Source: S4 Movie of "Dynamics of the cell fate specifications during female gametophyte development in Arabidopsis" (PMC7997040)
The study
The authors grow isolated Arabidopsis thaliana ovules in culture and film the female gametophyte inside them by spinning-disk confocal microscopy, using fluorescent marker lines, to study when and how its cells (egg, central, synergid and antipodal cells) take on their identities.

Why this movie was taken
It follows markers used to report egg cell fate at stage FG5 (the 8-nucleate/7-celled stage). One ovule, Columbia background with no mutation stated, carries two reporters. Green is EC1.2pro::mtKaede, a mitochondrial fluorescent protein driven by the promoter of an egg cell gene. Magenta is ABI4pro::H2B–tdTomato, a histone-based nuclear label driven by the ABI4 promoter. The paper notes that some signal in the ovule at 0:00 is background. Single panel; one image every 10 min; the printed clock gives hours:minutes from the onset of observation, 00:00 to 24:50. Scale bar 20 µm in the movie caption (the matching figure legend says 10 µm).

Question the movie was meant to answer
When and where in the ovule is each reporter seen, and how do the labelled structures change over time?

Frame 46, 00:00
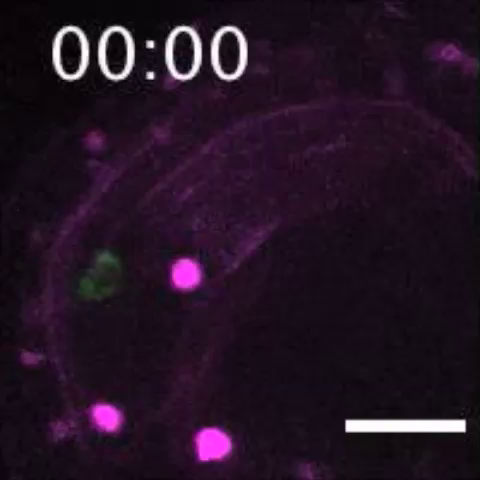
The Arabidopsis ovule wraps sporophytic integuments around the female gametophyte, the haploid embryo sac. In normal development, three mitoses within one shared cytoplasm give eight nuclei, and walls then divide them into seven cells at FG5: egg, two synergids, central cell with two polar nuclei, and three antipodals. The egg and synergids lie at the micropylar end, where the pollen tube enters. Each cell must then switch on its own genes, and the two reporters test the order of this in the egg: EC1.2-driven mtKaede marks mitochondria once that egg cell promoter is active, while ABI4-driven H2B–tdTomato should mark the chromatin.

At the start, the EC1.2 promoter already appears active, but weakly, in one cell. Its mitochondria form a small, dim, clumpy cluster around a darker center, probably gathered about the nucleus, inside the broad end of the sac. This is probably the young egg cell. No clear H2B–tdTomato nucleus sits within that cluster, so ABI4 promoter output is not yet detectable there. Three intense compact bodies do appear in the tdTomato channel, one inward of the cluster and two farther away. Because the authors report background at this time, they cannot be assigned to gametophyte nuclei yet; the faint ovule outlines are probably autofluorescence.

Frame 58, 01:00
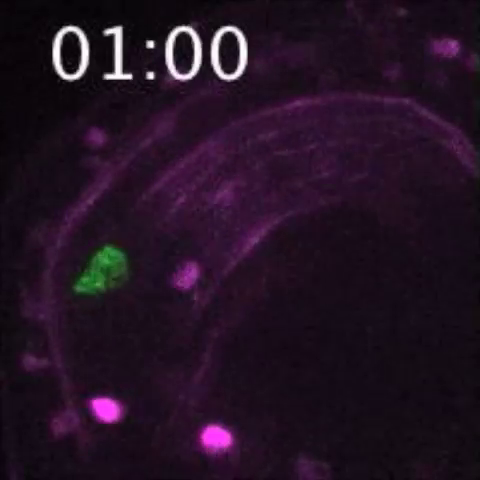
The presumed egg cell is building up EC1.2-driven mtKaede, so its egg-type gene expression is probably strengthening. Its mitochondria brighten gradually, most clearly after about 00:30, and the cluster stays in one cell, looking fuller and tapered at one end. New protein is presumably being imported into existing mitochondria; brightness lags promoter activity because Kaede must be made, folded and matured. A slight focus change may add to the gain, since the ovule outlines also sharpen.

No distinct H2B–tdTomato nucleus is visible among these mitochondria, so ABI4 reporter output still trails EC1.2 output in this cell.

The compact tdTomato-channel body inward of the egg fades strongly in the second half of the hour. Of the two distant bodies, one also shrinks by about a quarter in area while its core stays intense, and the other hardly changes. This selective loss argues against uniform bleaching. Histone labels usually persist, so promoter shutdown alone is an unlikely cause; the bodies may be leaving the focal plane or may be fading background material, and their identity remains open.

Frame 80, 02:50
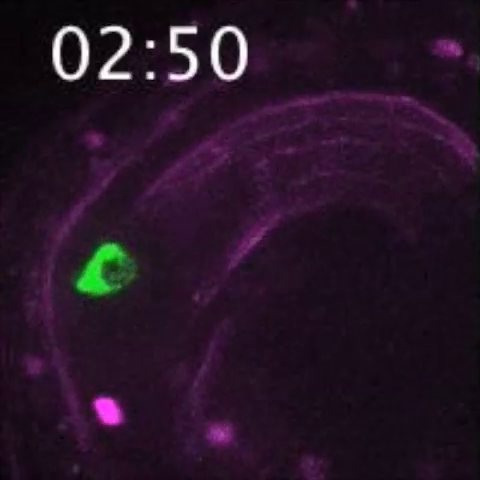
The presumed egg cell keeps accumulating EC1.2-driven mtKaede, and its interior is becoming visibly asymmetric. The signal nearly doubles between 01:00 and 02:30 without spreading to a neighbouring cell; a dip at 01:40 lasts one frame, so it reflects focus or detection rather than expression. From about 01:20 the mitochondria gather into dense masses at the tapered end and along one flank, and by 01:40 they surround a round, mitochondria-poor space. That space ends up off-center, opposite the tapered end, with only a thin mitochondrial layer on its far side. It is probably the nucleus, though an enlarging vacuole would exclude mitochondria too. Mature Arabidopsis eggs are polarized, with the nucleus toward the chalazal end, so this may be polarity taking shape; a slight focus change could also expose the space.

If it is the nucleus, its lack of a distinct H2B–tdTomato signal means ABI4 reporter output is still undetectable.

The inward tdTomato-channel body is gone by about 01:40. From then on one distant body fades unevenly to a faint trace, while the other stays intense, so these bodies change independently, and their identities remain unresolved.

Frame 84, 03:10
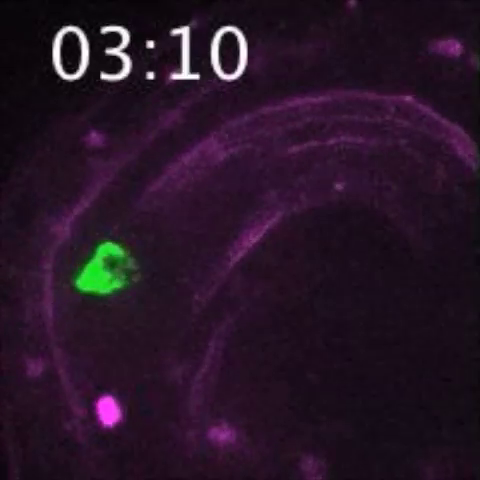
The presumed egg cell keeps its polarized layout, but its mitochondria are redistributed around the mitochondria-poor space. At 02:50 that space was a single round area. By 03:10 it is smaller and irregular, with labelled mitochondria cutting across it and only a broken, patchy layer on the side away from the tapered end, where the dense mass remains. Mitochondria probably moved over the surface of the nucleus or vacuole; in plant cells they travel mainly along actin, fast enough to rearrange within one 10-minute interval. A slightly different optical section through the same cell would look similar, and the integument outlines also shift in detail, so shrinkage of the compartment itself cannot be concluded.

EC1.2-driven mtKaede stays confined to this cell and is about a tenth stronger than at 02:50. Its dense mass is close to the brightest level the display can show, which would hide part of any gain, so reporter accumulation has probably not stopped. No H2B–tdTomato nucleus has appeared in the space, so ABI4 reporter output is still undetected here. The intense distant body persists, its identity still unresolved.

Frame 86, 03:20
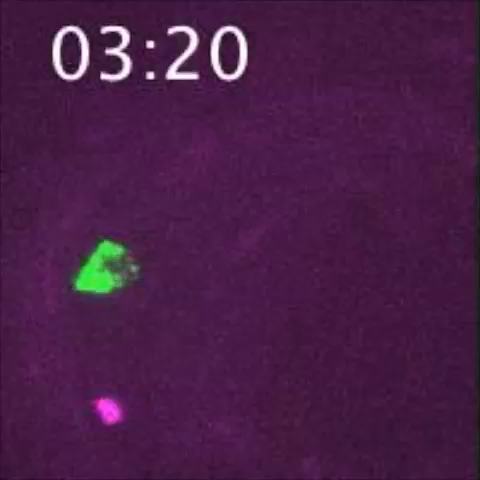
The presumed egg cell holds its polarized state over these ten minutes. Its EC1.2-driven mtKaede remains strong and confined to one cell, and the dense mitochondrial mass still fills the tapered end. The mitochondria-poor space persists on the opposite side, bordered by scattered mitochondria. Its persistence favors a real compartment, nucleus or vacuole, over a passing gap, while the mitochondria around it rearrange only slightly.

The tdTomato-channel haze does not report ABI4 promoter activation: it rises abruptly and evenly, even outside the ovule, so it is most likely a change in illumination or detection. The integument outlines are nearly lost in it, but this does not show that the tissue changed. No distinct H2B–tdTomato nucleus stands out in the egg, although a weak one could now be hidden.

The distant intense body persists in place but looks smaller and more irregular. Its faint margin may simply be masked, so breakdown cannot be inferred.

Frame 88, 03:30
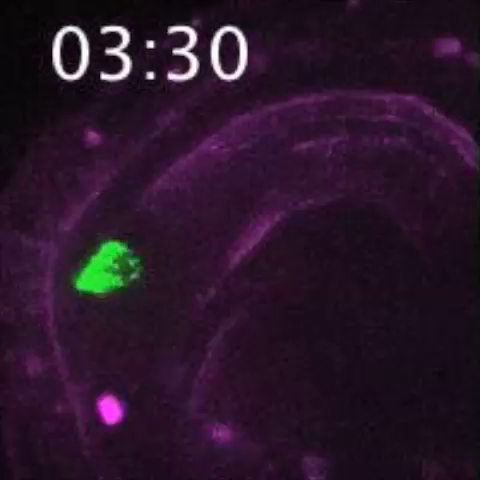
The presumed egg cell keeps its polarity. Dense EC1.2-driven mtKaede mitochondria still fill the tapered end, and the mitochondria-poor space lies opposite. The space is now a small, irregular patch crossed by mitochondria, and the dense mass reaches further along its flank. Mitochondria have probably shifted over the nucleus or vacuole again, though a small focal change would look similar. Reporter output stays high and confined to this one cell.

The tdTomato-channel haze is gone within one interval and the integument outlines return intact, confirming that the haze was an imaging change rather than a tissue response. With it cleared, the egg still shows no distinct H2B–tdTomato nucleus, so ABI4 reporter output there remains undetected, and the haze was not hiding a strong signal.

The distant intense body is again a compact, smooth oval in the same place, so its ragged shape at 03:20 was masking, not breakdown. Weaker spots in the surrounding sporophytic tissue are probably background.

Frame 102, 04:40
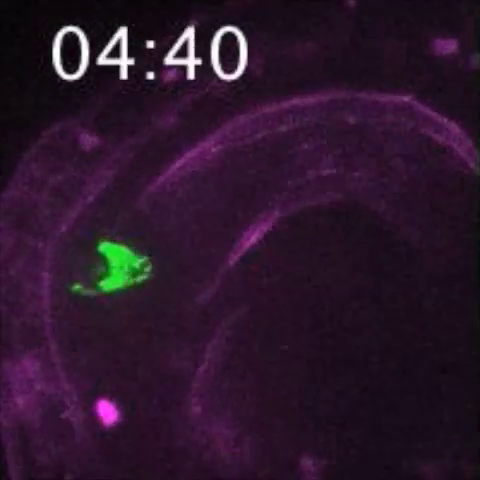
The presumed egg cell is reorganizing its cytoplasm, with mitochondria leaving the tapered end and concentrating toward the sac interior. Through 03:50 the dense mass still fills that end. By 04:00 a dark cleft splits it into two lobes, and by 04:40 the cleft is a broad hollow capped by a dense crescent of mitochondria. A thin mitochondrial strand still runs along one flank to the old tip, so the cell probably extends around the hollow rather than having retracted.

A growing vacuole would explain this, squeezing cytoplasm into a thin layer and pushing organelles inward. Mature Arabidopsis eggs have a large micropylar vacuole and a chalazal nucleus, so polarity is probably maturing if the tapered end is micropylar. The integument outlines also change, so a focal shift may contribute. The earlier dense tapered end was therefore not a settled polarized state.

EC1.2-driven mtKaede stays strong in this one cell, still without a distinct H2B–tdTomato nucleus. The distant intense body persists, unidentified.

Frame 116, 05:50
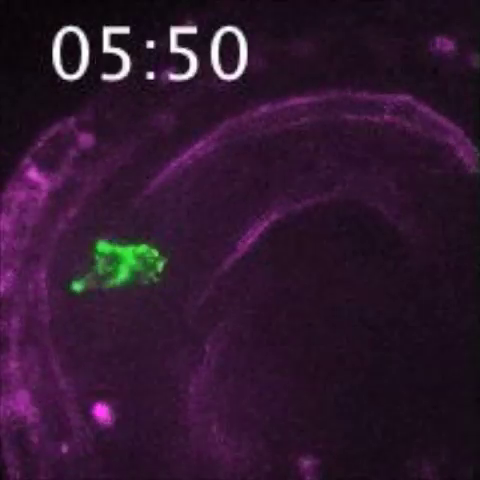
The presumed egg cell is spreading its mitochondria out along its long axis, and its interior now seems to hold two compartments. The dense crescent seen at 04:40 loosens gradually. Mitochondria reappear in patches along the flank and at the old tip by 05:10, and from 05:20 the labelled region reaches further toward the sac interior. By 05:50 mitochondria ring a small dark space at that inner end, while a denser band separates it from the older hollow, now crossed by strands. The inner space is probably the nucleus and the hollow a vacuole, which would fit a maturing, elongating egg, but without a membrane marker the cell's own growth is unproven.

EC1.2-driven mtKaede stays in this cell; its less solid look probably reflects dispersal rather than promoter shutdown. Neither space contains a distinct H2B–tdTomato nucleus.

The outer sporophytic cells brighten in the tdTomato channel, mostly after 05:20. This signal is diffuse and outlines cells, so it is more likely autofluorescence, perhaps from stress or a focal shift, than ABI4-driven histone.

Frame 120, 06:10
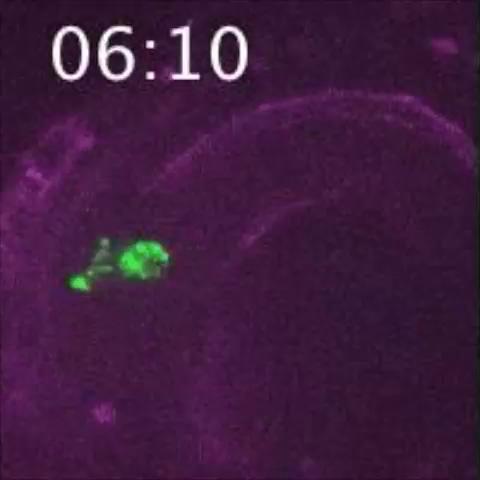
The presumed egg cell is gathering its mitochondria into two pools, reversing the spread along its axis seen at 05:50. By 06:00 the flank has thinned to faint strands while the old tip carries a larger, brighter patch. By 06:10 most mitochondria form a compact, rounded mass toward the sac interior, partly enclosing a small dark space, and only weak, thread-like mitochondria link it to the tip. Probably the inner mass surrounds the nucleus, and a vacuole fills the middle, crossed or lined by thin cytoplasmic strands along which mitochondria could travel. The bridging strands and steady outer ends favor one cell rearranging over division or separation, though a focal shift could exaggerate the gap.

EC1.2-driven mtKaede stays strong and confined to this cell. The even haze in the tdTomato channel returns at 06:10, again beyond the ovule, so the faded integuments and distant body reflect imaging. No H2B–tdTomato nucleus stands out in the egg, but a weak one could be masked.

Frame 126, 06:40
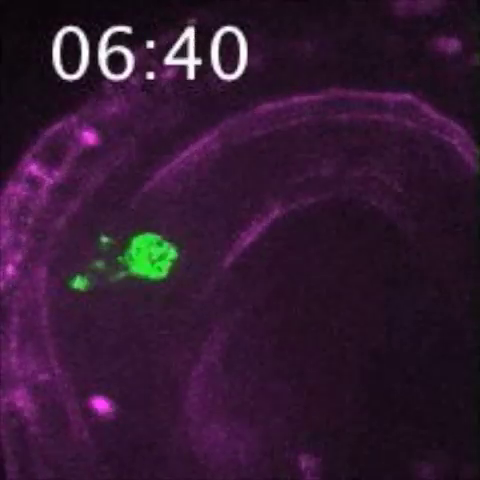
The presumed egg cell is concentrating its mitochondria still more strongly at its inner end, continuing the two-pool layout seen at 06:10. At 06:20 and 06:30 the inner mass is fuller and mitochondria still trail toward the old tip. By 06:40 that mass is a dense, nearly round ball extending slightly further into the sac, while the bridge is reduced to isolated spots and the tip patch is smaller. Mitochondria probably moved inward along thin cytoplasm beside a central vacuole and packed around the nucleus. The single dark space has given way to small gaps, as if mitochondria now cover its face, although a slightly different optical section could do the same.

EC1.2-driven mtKaede remains strong in this one cell. The tdTomato-channel haze clears by 06:20, and still no distinct H2B–tdTomato nucleus is visible, though dense mtKaede could hide a weak one. The distant body returns intact. A compact spot sharpens in the outer integument by 06:30; its sporophytic position argues against an egg fate signal.

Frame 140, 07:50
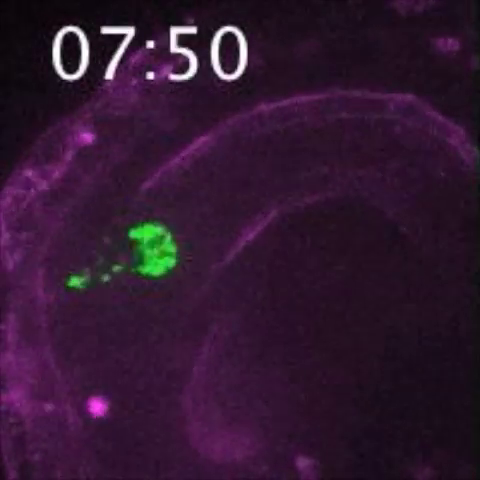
The presumed egg cell keeps its two mitochondrial pools, but the inner pool is rearranging around a compartment at the cell's inner end. By 07:00 the dense ball has opened into a ring around a round dark space, still visible at 07:10. This supports the idea that mitochondria had covered the face of a nucleus at 06:40. From 07:20 the ring becomes irregular, and by 07:50 it is a thick crescent with small gaps, bulging into the sac and hollow toward the old tip. A central vacuole pressing on the perinuclear cytoplasm could shape it this way, though a shifted optical section could too.

Of the two trails of mitochondria toward the tip, one fades after 07:10 while the other persists as beads leading to a steady tip patch, so the cell probably still spans the gap.

EC1.2-driven mtKaede stays strong in this cell only. The exposed dark space held no distinct H2B–tdTomato signal, so ABI4 reporter output remains undetected. The outer integument signal is steady until a drop confined to 07:50, too brief to count as a tissue change; the distant body persists.

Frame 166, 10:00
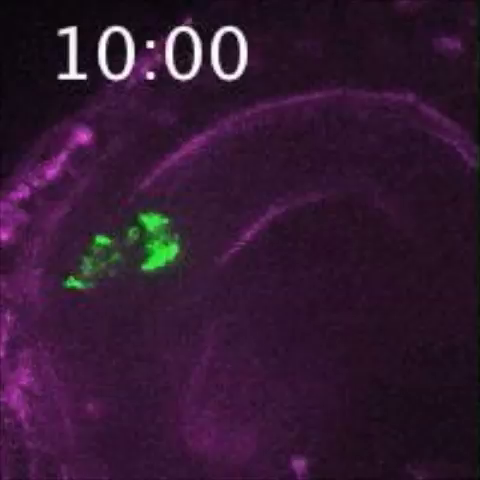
The presumed egg cell is again sending mitochondria from its inner pool back toward the old tip, loosening the two-pool layout. At 08:10 the inner pool still encloses a darker, round area, probably the nucleus. A separate cluster appears on the flank that had faded earlier by 08:30, and by 09:40 scattered mitochondria fill much of the gap, while the inner pool thins to a crescent. By 10:00 the crescent is two uneven lobes, and fainter mitochondria spread through the tip half. Movement through cytoplasm around a vacuole is likely, though a changed optical section could reveal the flank. These repeated reversals suggest continuing cytoplasmic remodelling rather than one-way polarization.

EC1.2-driven mtKaede stays confined to this cell, with no distinct H2B–tdTomato nucleus. The distant body dims by 08:10, flickers, partly recovers at 09:30 and nearly vanishes by 10:00, staying in place; this stop-and-start loss fits drifting out of focus better than bleaching. Meanwhile the outer integument brightens modestly as an irregular beaded band, more like autofluorescent contents or walls than nuclei.

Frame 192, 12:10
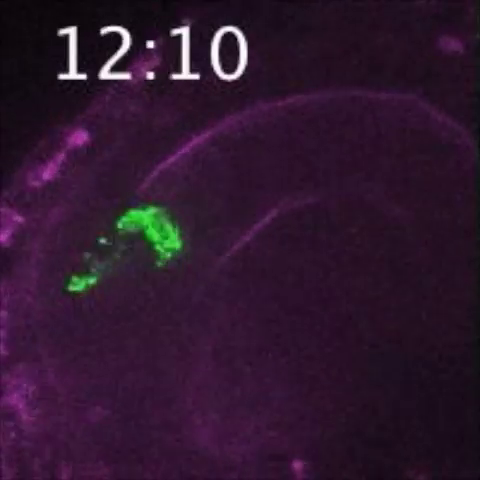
The presumed egg cell pulls its mitochondria back into an inner cap, reversing the loosening seen at 10:00. The two inner lobes merge into one band by 10:20. Mitochondria then line both flanks and converge on the old tip at 10:40 and 11:00, and still spread along them at 11:40, which supports one tapered cell whose cytoplasm surrounds a central hollow, probably a vacuole. From 11:50 the flanks thin, and by 12:10 an arch of mitochondria caps the hollow, with a small tip patch and scattered specks between them. The arch may drape over the nucleus, but no round nuclear outline is clear. The thread-like texture within it suggests the mitochondria are less tightly packed in this optical section.

EC1.2-driven mtKaede remains strong and confined to this cell, consistent with maintained egg identity, and no H2B–tdTomato nucleus is distinguishable. The distant tdTomato-channel body, nearly lost at 10:00, reappears in the same place at 10:40 and 11:00 and weakly at 12:00, so it had gone out of the focal plane rather than been destroyed or bleached. The outer integument's beaded band also dims slightly and breaks up, probably as background changes.

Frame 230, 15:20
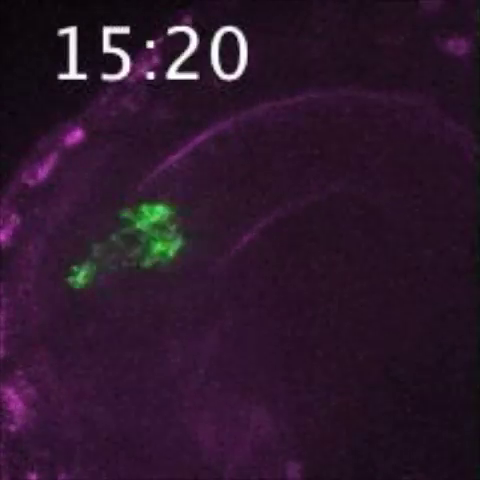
The presumed egg cell first packs its mitochondria tightly at its inner end, then lets them loosen. The arch seen at 12:10 thickens by 12:40, opens around the hollow at about 13:20, and is a dense bar again by 14:10, while sparse mitochondria still mark both flanks and the old tip. By 14:50 the bar has opened into an irregular ring around small gaps, and by 15:20 uneven inner clusters join a faint mesh reaching toward the tip. Mitochondria are probably spreading back through thin cytoplasm around the vacuole, perhaps uncovering the nucleus, though no smooth nuclear outline confirms this.

EC1.2-driven mtKaede remains confined to this cell but drops by about a fifth to a quarter at 15:20. Dispersal, a focal shift or weaker detection could explain so late a drop; the integument outlines also soften slightly, so loss of promoter activity cannot be inferred.

No H2B–tdTomato nucleus appears in the egg, even as the dense mass opens. The outer integument's bright patches stay largely unchanged in place, consistent with sporophytic background.

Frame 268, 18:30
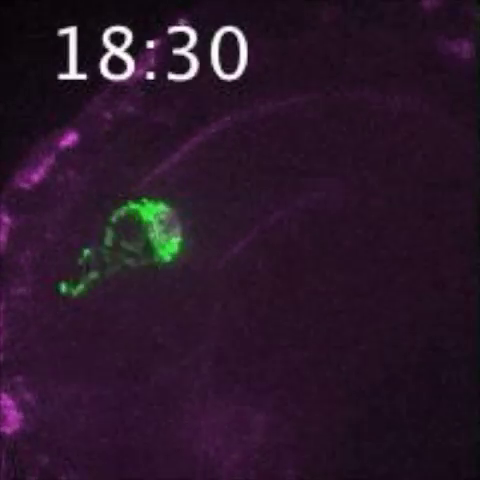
The presumed egg cell now shows its first ABI4 reporter output. From about 16:00 to 16:30 the tdTomato-channel signal inside the mitochondrial cap at the cell's inner end rises above its earlier flat level. By 17:30 it is a faint, rounded patch, and by 18:30 it has about doubled from 16:30. Mitochondria border it there, where a nucleus would be expected, so it is probably H2B–tdTomato accumulating on egg chromatin well after EC1.2 output began. Mitochondria elsewhere in the cell gain almost nothing in this channel, and equally dense ones over this place gave no such signal earlier, so mtKaede leaking across is unlikely; a focal shift could still affect when it is first seen.

The cell also separates its compartments more clearly. Mitochondria outline a hollow at 15:50, pack into a short inner bar by 16:50, then spread around the hollow again. By 18:30 a dense band divides the faint patch from the hollow, probably a vacuole, while beaded mitochondria line its flank and trail into the narrow tip. The tip lies only slightly beyond its place at 15:20, mostly because the ovule itself shifts, so tip growth is not shown.

EC1.2-driven mtKaede is bright again by 15:30, so the dimming at 15:20 was transient rather than promoter shutdown.

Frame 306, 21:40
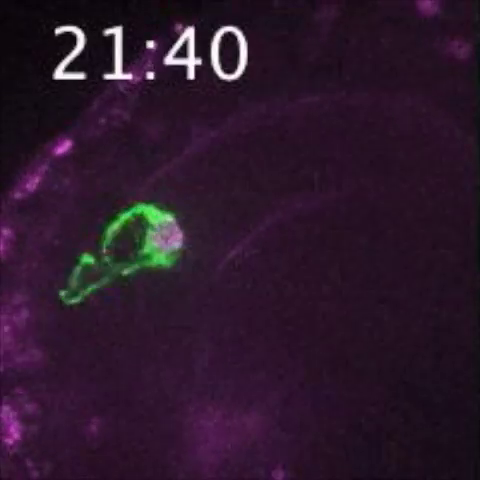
The egg cell is now accumulating ABI4-driven H2B–tdTomato in its nucleus, confirming the faint patch seen at 18:30. The signal stays at the cell's inner end, roughly doubles between 18:30 and 21:40, and by 21:10 is a distinct round body about 6 µm across. The integument outlines and patches do not brighten with it, so a general detection gain is unlikely, although mitochondria clearing from its face may help reveal it. ABI4 reporter output thus became detectable at least 16 hours after EC1.2 output, which was already on when filming began. That is too long for tdTomato maturation alone to explain, though detection sensitivity may differ.

The labelled nucleus also clarifies the cell's polarity: it lies toward the sac interior, separated from the tapered end by a hollow, almost certainly the vacuole; in unfertilized Arabidopsis eggs, mitochondria form a mesh outside a cell centre probably occupied by large vacuoles [PMC10095797]. Mitochondria scatter around this hollow between 19:30 and 21:10, then by 21:40 form smooth, nearly continuous lines along the flanks to the tip. They have probably aligned in thin peripheral cytoplasm, perhaps elongating or fusing. EC1.2-driven mtKaede remains strong and confined to this cell.

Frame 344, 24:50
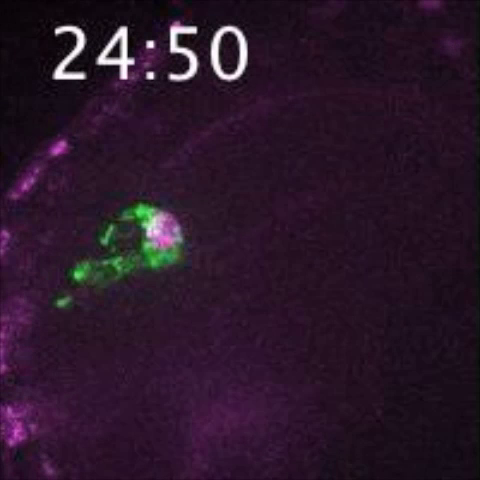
The egg cell keeps building up ABI4-driven H2B–tdTomato in its nucleus, so this later reporter is now clearly on while EC1.2-driven mtKaede persists. The nuclear signal keeps rising to the end, to more than one and a half times its level at 21:40, while the integument patches stay roughly steady, which argues against a detection gain. The nucleus stays round, about 6 µm across and at the cell's inner end, which indicates a single interphase nucleus. The uneven nuclear signal at 24:50 is probably mitochondria overlapping it in a noisier image, as also at 22:40, rather than chromatin change.

The smooth mitochondrial lines of 21:40 last until 22:00 and then largely break into clumps by 22:10. A continuous thread returns along one flank at 23:00, and by 24:50 the mitochondria are short fragments along the flanks and a separate tip patch. Fusion and fission or redistribution in and out of the section could explain this coming and going, so lasting fusion is unsupported. The vacuole-like hollow and inner nucleus persist, so overall polarity is stable despite mobile mitochondria. No other gametophyte nucleus is clearly labelled in this plane.

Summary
The young egg cell, one of seven cells in the embryo sac, expresses egg genes while building a polarized interior. EC1.2-driven mtKaede is already weakly present at 00:00 in a small mitochondrial cluster, about triples over three and a half hours and stays in one cell. From 03:50 to 06:40 a hollow, probably a vacuole, opens in the tapered half, and mitochondria concentrate toward the sac interior. They then repeatedly disperse and regather, still leaving a pool at the inner end and a smaller one at the tip. Meanwhile the labelled cell extends into the sac: its inner end advances about 10 µm by 12:00 and then holds, while the tip stays nearly fixed.

Nuclear H2B–tdTomato first rises at about 16:00–16:30, is a faint round patch by 17:30, distinct by 21:10, and strengthens to the end. At 24:50 the labelled nucleus lies at the inner end, bordered by mitochondria, with the hollow between it and the tip. This fits the known egg layout, with a chalazal nucleus and mitochondria meshed around large vacuoles [PMC10095797]. Egg identity thus appears in steps: EC1.2 output, then visible polarity, then ABI4 output.

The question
The movie answers this partly: well for order and place, less well for onset. EC1.2 reporter output is visible in one presumed egg cell at 00:00, so its true start was missed. It is strong by 03:20 and persists to 24:50; drops at 01:40 and 15:20 last one frame and are not expression changes. The mitochondria change from a compact cluster (00:00) to two pools (06:10), an inner cap with tip patch (12:10), and fragments around nucleus and hollow (24:50).

ABI4 reporter output appears in that cell's nucleus at least 16 hours later and is clear by 21:10. Three compact tdTomato-channel bodies at 00:00 fade one after another, the last coming and going until about 12:00; they and the integument patches are probably background. Dense mitochondria and whole-field haze (03:20, 06:10) could hide weak signal, and this is one ovule.

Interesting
1. The mitochondria-labelled region doubles in length, from about 12 µm at 02:00–03:00 to 22 µm at 12:10 and about 24 µm at the end, while the ovule shifts by only 1–2 µm. The egg probably elongates into the central cell's space. I am fairly confident, because in the study's membrane-marker ovule (S3 Movie) a cell beside the synergids, probably the egg, bulges into the central cell over similar hours, although mitochondria may also enter existing cytoplasm. An egg-specific membrane marker in 3D would test it.

2. Mitochondria repeatedly gather at the inner end and disperse (06:40, 10:00, 12:10, 13:20, 14:10, 15:20), while the overall layout holds. Actin transport around a growing vacuole might drive this. I am fairly confident of redistribution, less of its cause or of any regular rhythm. Faster z-stacks with actin and vacuole markers, plus actin inhibitors, would test it.

3. The polarized layout appears hours before ABI4 output, and most of the elongation is over before it too, so ABI4 expression may mark later maturation rather than start polarity. The order is fairly secure here, the meaning speculative, because a reporter can lag and the early nucleus was unlabelled. A constitutive nuclear marker, a faster ABI4 reporter and *abi4* mutants would test it.

